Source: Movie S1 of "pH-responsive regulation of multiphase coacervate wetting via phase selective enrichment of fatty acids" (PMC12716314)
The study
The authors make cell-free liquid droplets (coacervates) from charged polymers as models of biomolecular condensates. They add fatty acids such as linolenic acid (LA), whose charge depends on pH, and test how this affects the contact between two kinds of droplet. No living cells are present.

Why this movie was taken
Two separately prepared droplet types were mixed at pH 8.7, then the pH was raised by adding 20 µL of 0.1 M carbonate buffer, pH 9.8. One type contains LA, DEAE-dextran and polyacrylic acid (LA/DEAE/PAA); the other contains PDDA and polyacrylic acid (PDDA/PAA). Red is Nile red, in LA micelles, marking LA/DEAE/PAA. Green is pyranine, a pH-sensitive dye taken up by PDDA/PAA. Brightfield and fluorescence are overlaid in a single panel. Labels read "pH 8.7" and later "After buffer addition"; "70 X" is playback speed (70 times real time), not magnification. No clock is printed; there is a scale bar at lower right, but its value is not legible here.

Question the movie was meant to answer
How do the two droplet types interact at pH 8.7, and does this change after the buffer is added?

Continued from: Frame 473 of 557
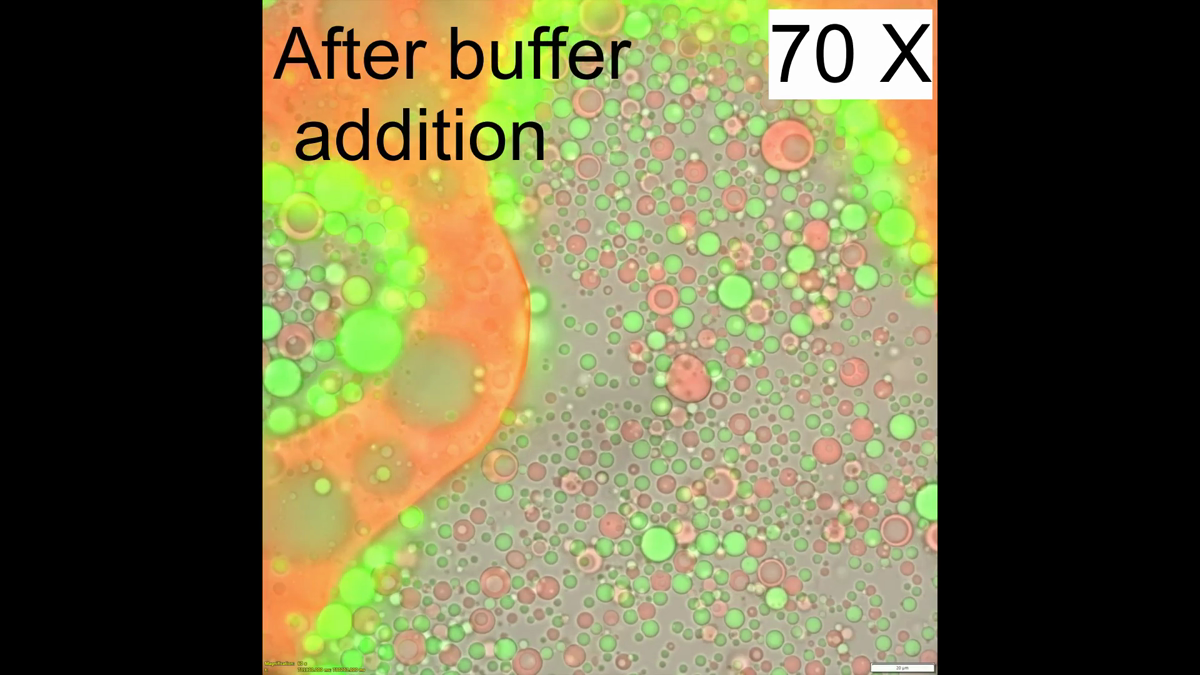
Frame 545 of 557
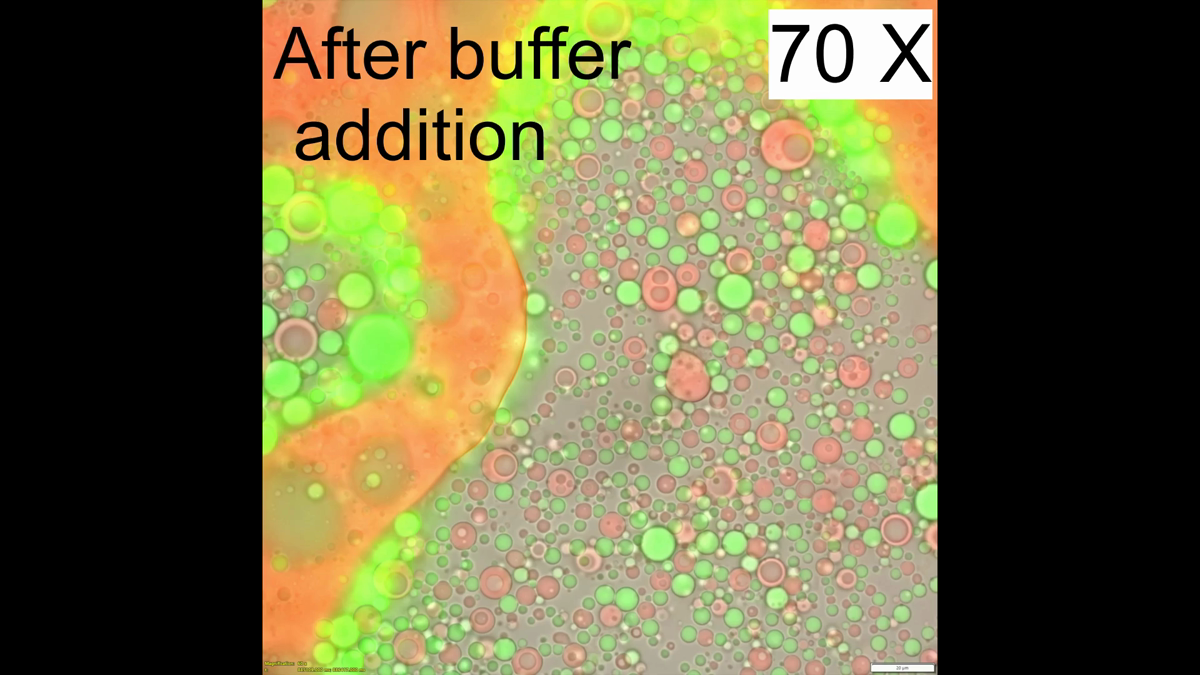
LA/DEAE/PAA loses its most prominent remaining vacuole in a sudden late step. The large vacuole at the left body's bend stays stable for most of the interval, then vanishes, leaving continuous LA and a small dark-rimmed pocket around a pyranine-bearing spot. Its fluid probably escaped through a ruptured LA film. Both LA borders move inward to fill the space: the largest PDDA/PAA droplet in the left lake shifts toward it, while PDDA/PAA droplets by the outer bend become more exposed as LA recedes. Drainage flow can therefore cause exposure without a loss of adhesion. The smaller cargo-bearing vacuole below survives.

Fusion remains selective. Two hollow LA droplets in the central lake join walls but keep separate cores, so their shells fuse before their watery interiors. PDDA/PAA droplets at the right body's border consolidate, and one is left in the lake. Most others stay attached, so partial wetting persists without general release or engulfment.

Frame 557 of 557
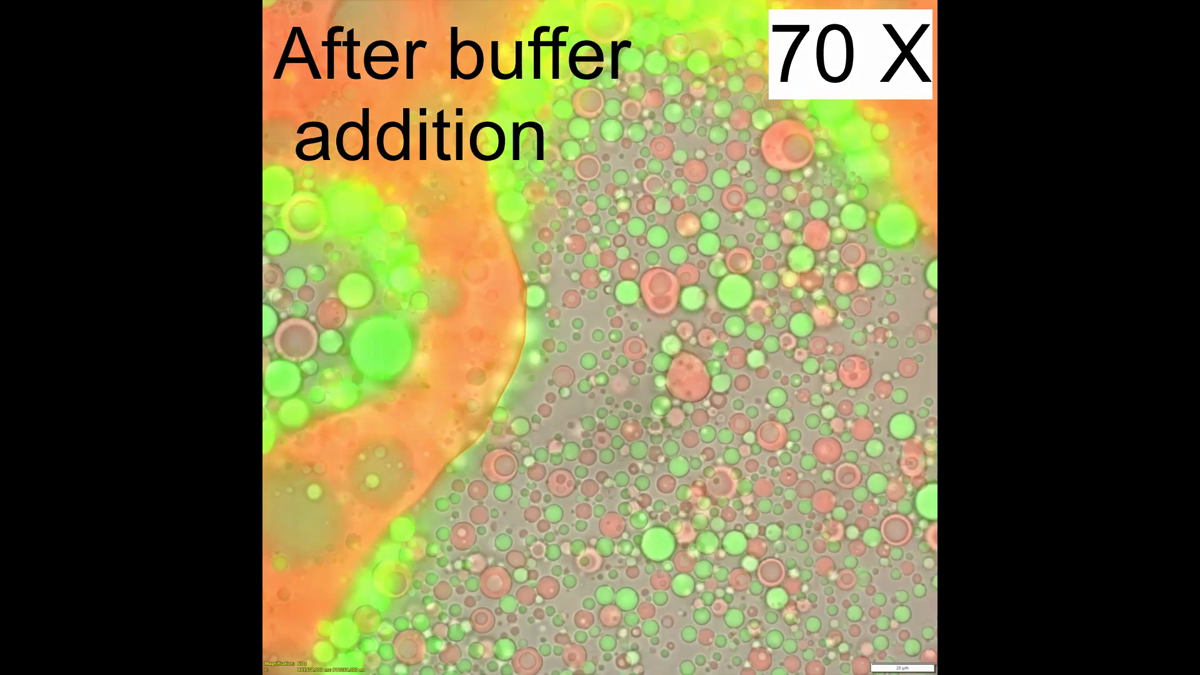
LA/DEAE/PAA keeps losing trapped water on a small scale while its large bodies hardly move. In the left body, the dark-rimmed pocket left by the last vacuole shrinks and fades early, along with its pyranine spot, probably through final drainage, with the spot moving out of focus. The lower cargo-bearing vacuoles remain. In the central lake, a third hollow LA droplet rises into the double-cored one from below and fuses its shell. In the last exposure the two original cores then give way to one larger, rounder core of about their summed volume, so the LA film between them has ruptured. They stayed separate for about 50 s after their shells joined.

PDDA/PAA still fuses only with itself: several droplets crowded on the left body's outer border become one larger, round droplet that stays attached. In the central lake, free PDDA/PAA and LA droplets lie side by side, many touching, with hardly any PDDA/PAA enclosed by LA. The movie thus ends with PDDA/PAA largely exposed: partially wetted on the large bodies and free or merely touching in the lake. Because the buffer transition was cut, it cannot show how much of this arrangement pH caused.

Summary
Two immiscible condensates, LA/DEAE/PAA (Nile red) and PDDA/PAA (pyranine), share water. Each fuses with its own kind, and interfacial tensions set how they touch each other. A small printed clock advances about 6.2 s per new exposure.

At pH 8.7 (frames 1–117, about 4 min), LA droplets merged into spread, irregular domains, most extensively between frames 17 and 83. Small PDDA/PAA droplets gathered on and within LA outlines, two large ones stayed enclosed, and one LA droplet visibly wrapped part of a PDDA/PAA droplet (100–115).

A new recording starts at frame 118, with the clock reset, and lasts about 15 min. LA was a nearly continuous, vacuole-filled phase around water lakes. Its network withdrew and thinned (119–163), broke (163–265) and rounded into separate bodies (by 313, about 7 min). Vacuoles drained, often within one or two exposures. PDDA/PAA fused with itself, crowded LA borders partly exposed, or floated free; a few droplets stayed inside LA vacuoles.

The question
At pH 8.7 LA wets PDDA/PAA without mixing: one pair joins into a common outline within about 6 s (100–103), although it stops at partial engulfment, and the overlay cannot prove depth for the enclosed droplets.

After buffer, contact shifts from enclosure toward exposure, that is, toward dewetting. Pyranine droplets inside the remaining large LA bodies fall from about 4 to 1 per 1,000 µm² (163 to 557, a rough count in one focal plane), several emerge (133–163, 163–229 and 313–383), and free LA and PDDA/PAA droplets lie side by side in the lake. Separation is incomplete: droplets still adhere to LA borders, and in other coacervates changing interfacial tensions also gives partial wetting between engulfed and nearly separate states (PMC12232295).

The cut hides the transition and there is no mock-buffer control, so this movie alone cannot prove pH as the cause. Companion movies support it: at pH 9.3 with LA, an enclosed PDDA/PAA droplet leaves its LA shell within about 80 s, and LA wets PDDA/PAA again as pH falls. Higher linolenic acid charge and weaker DEAE charge probably alter the interfacial balance; salt and dilution may contribute.

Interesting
1. LA vacuoles drain in sudden steps (538–544), and some hold PDDA/PAA (395, 557). Vacuoles in DNA droplets likewise pop on reaching the surface (PMC10275875). A companion movie shows vacuolation behind a urease-driven basic front, favouring phase separation inside LA over water trapped by mixing, though trapping is not excluded. Confocal stacks through buffer addition, with pH-matched and salt-matched controls, would test this.

2. Two hollow LA droplets fused shells at frame 532 but kept separate cores for about 50 s, until the cores merged in the last exposure. A slowly draining LA film probably protects compartments for a time. Varying LA viscosity and measuring core survival would test it.

3. Lakes look poor in pyranine after buffer, while vacuoles seem to retain some (163). Vacuoles may hold older medium, or out-of-focus signal may mislead. Pyranine's ground-state pKa is 7.3–7.7 (PMC9494743), so it should change little above pH 8.7; stronger uptake or dilution is likelier. Confidence is low, because exposure may differ between recordings. Fixed-exposure ratiometric confocal imaging with an inert tracer would test this.

